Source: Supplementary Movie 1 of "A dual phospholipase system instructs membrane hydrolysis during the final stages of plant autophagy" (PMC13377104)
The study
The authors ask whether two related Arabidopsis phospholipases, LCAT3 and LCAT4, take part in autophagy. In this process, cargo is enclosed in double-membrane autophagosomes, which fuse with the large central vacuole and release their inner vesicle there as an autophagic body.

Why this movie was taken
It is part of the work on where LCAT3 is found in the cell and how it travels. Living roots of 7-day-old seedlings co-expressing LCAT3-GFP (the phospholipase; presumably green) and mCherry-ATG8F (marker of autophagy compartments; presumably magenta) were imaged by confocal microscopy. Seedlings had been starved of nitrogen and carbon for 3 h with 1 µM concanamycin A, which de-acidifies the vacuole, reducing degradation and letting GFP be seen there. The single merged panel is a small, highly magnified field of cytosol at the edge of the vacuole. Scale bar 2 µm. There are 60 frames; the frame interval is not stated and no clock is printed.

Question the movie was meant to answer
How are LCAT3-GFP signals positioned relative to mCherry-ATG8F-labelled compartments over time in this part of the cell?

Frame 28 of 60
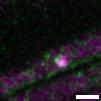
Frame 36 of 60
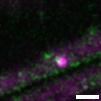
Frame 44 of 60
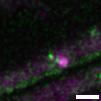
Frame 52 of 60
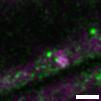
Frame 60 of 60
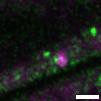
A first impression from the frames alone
One LCAT3 spot persists on a fixed flank of the ATG8F body and shifts with it. Seen in frames: from frame 28 an LCAT3 spot recurs on the same flank, about 0.3 to 0.5 µm from the body's centre (notes). Its outer part is LCAT3 only and its inner part overlaps ATG8F (frames 29, 33, 34, 39). When the body shifts late in the movie, the spot is still on that flank (frames 56, 60), while the LCAT3 punctum farther along the vacuolar edge stays put. LCAT3 never spreads around the body. Inference: this could be a docked vesicle (MVB/TGN type), an LCAT3 domain on the autophagic membrane, or a phospholipase held at a phagophore rim or contact site. A localised phospholipase contact is unusual for a marker expected either to coat the whole membrane or to stay apart. The overlap is close to the resolution limit.

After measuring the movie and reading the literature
Phospholipase spot stays on one autophagosome flank
In the one autophagosome filmed, a spot of the phospholipase LCAT3 appears on one side and is still there when the movie ends, but evidence that it is physically attached rests on a single small sideways movement.

What speaks against the claim comes first. This is 1 body in 1 cell, with no vesicle marker, no depth information and no known frame interval. The spot's y movement does not follow the body, and in frames 28-44 its x movement is no more body-like than a neighbouring LCAT3 spot's. 'Shifts with it' is therefore only partly supported.

LCAT3 is a phospholipase that helps break autophagic bodies inside the plant vacuole. How it gets there is unknown. The paper finds about 10% overlap with ATG8F in the cytosol (Fig. 4d), no enrichment in ATG8A immuno-isolates (Fig. 1a), and draws the meeting inside the vacuole (Fig. 6g). This movie is its hint of an earlier encounter.

The persistent spot is real. The left flank of the ATG8F body is dark in green before frame 20. LCAT3 spots pass over the body's upper side in frames 20-27, and the flank is bright in 33 of 33 frames from 28 to 60. It sits 0.37 µm from the body's centre at a nearly constant angle. No other cytosol position tested held that signal for more than 6% of frames. Bleed-through is excluded, because the flank was dark when mCherry was brightest.

The case for attachment is one event. In frames 45-60 the body moves right and then left by about 0.2 µm, and the spot follows in x (r=0.70, p=0.03) while the neighbour does not (-0.18). The body's opposite edge gives the same result. That favours contact without proving it.

Whether LCAT3 stays confined to the flank is uncertain. Weak green rises just past the body's centre but not toward its far rim. My earlier fit-based reading of a body-wide rise is withdrawn.

I favour a docked Golgi/TGN/MVB-type vesicle at about 50%. Chance parking is the serious rival at about 30%, because other LCAT3 spots also sit still at the vacuolar edge. A membrane domain or forming amphisome is about 15%, artefact about 5%. Docking, fusion and transfer are untested.

The source paper states the encounter as transient proximity and proposes MVB-autophagosome fusion (legend). It does not report the fixed side, the 33-frame persistence or the partial co-shift, and no end of the association is seen. The nearest independent paper, PMC9584626, shows CFS1 puncta on distinct regions of VPS23A bodies and moving with them in Arabidopsis roots. What is left as new is small and comes from one body.

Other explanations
1) Chance parking beside, above or below the body, about 30%. FOR: the neighbouring and far LCAT3 spots also stay still for tens of frames; the body is nearly stationary; y movement fails and early x is not specific; no z information. AGAINST: x co-movement in frames 45-60 absent in the neighbour (p=0.03).
2) LCAT3 in a domain of the autophagic membrane, a phagophore rim, or an amphisome-like hybrid, about 15%. FOR: weak green extends just past the body's centre; LCAT3 gold on autophagic-body membranes (Fig. 4e). AGAINST: no rise toward the far rim; LCAT3 not enriched in ATG8A immuno-isolates (Fig. 1a); about 10% cytosolic co-localization (Fig. 4d). Fig. 4e concerns bodies inside the vacuole.
3) Bleed-through, chromatic shift or codec artefact, about 5%. AGAINST: the same flank is dark in frames 1-19, when mCherry was brightest.

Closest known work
Nearest: PMC13377104 (source, opened): same movie and claim that LCAT3 puncta associate with an autophagosome. Left as new: one fixed side, 33 of 33 frames without an observed end, and partial x co-movement in 1 body.
PMC9584626 (opened): Arabidopsis root; CFS1 bridges ATG8 autophagosomes to VPS23A MVBs; two GFP-CFS1 puncta sit on distinct regions of VPS23A puncta and CFS1 moves with VPS23A (Video 3); amphisomes by immuno-EM. Same kind of partial, co-moving association; no LCAT3.
PMC10453639 (opened): yeast Atg15 goes by the MVB route and was not detected on phagophores or autophagic bodies. Functional analogue, different localization.
PMC11187125 (opened, passages): CaLB1/ALIX condensates on autophagosomes; 3.9% of wild-type autophagosomes carried ESCRT signal. Different protein.
PMC7017292, PMC6299029 (search abstracts only): MVB-autophagosome reviews.

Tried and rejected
Bleed-through as the whole cause: rejected. Duplicates and green saturation: not found. Random cytosolic noise: rejected (6% at best against 33 of 33); this does not exclude a real spot parked by chance. Overlap pulling the body's centroid: rejected by the far-edge test. Tissue drift explaining x: not supported late, but y is shared drift (outer spot against body r=0.81). Rigid attachment in both axes: not supported. My earlier 'whole-body two- to threefold LCAT3 rise': withdrawn; the rise reaches just past the centre and not the far rim. First track had an outlier at frame 41 (x r=0.41); redone with a smoothed-peak track, with no detection at the window edge.

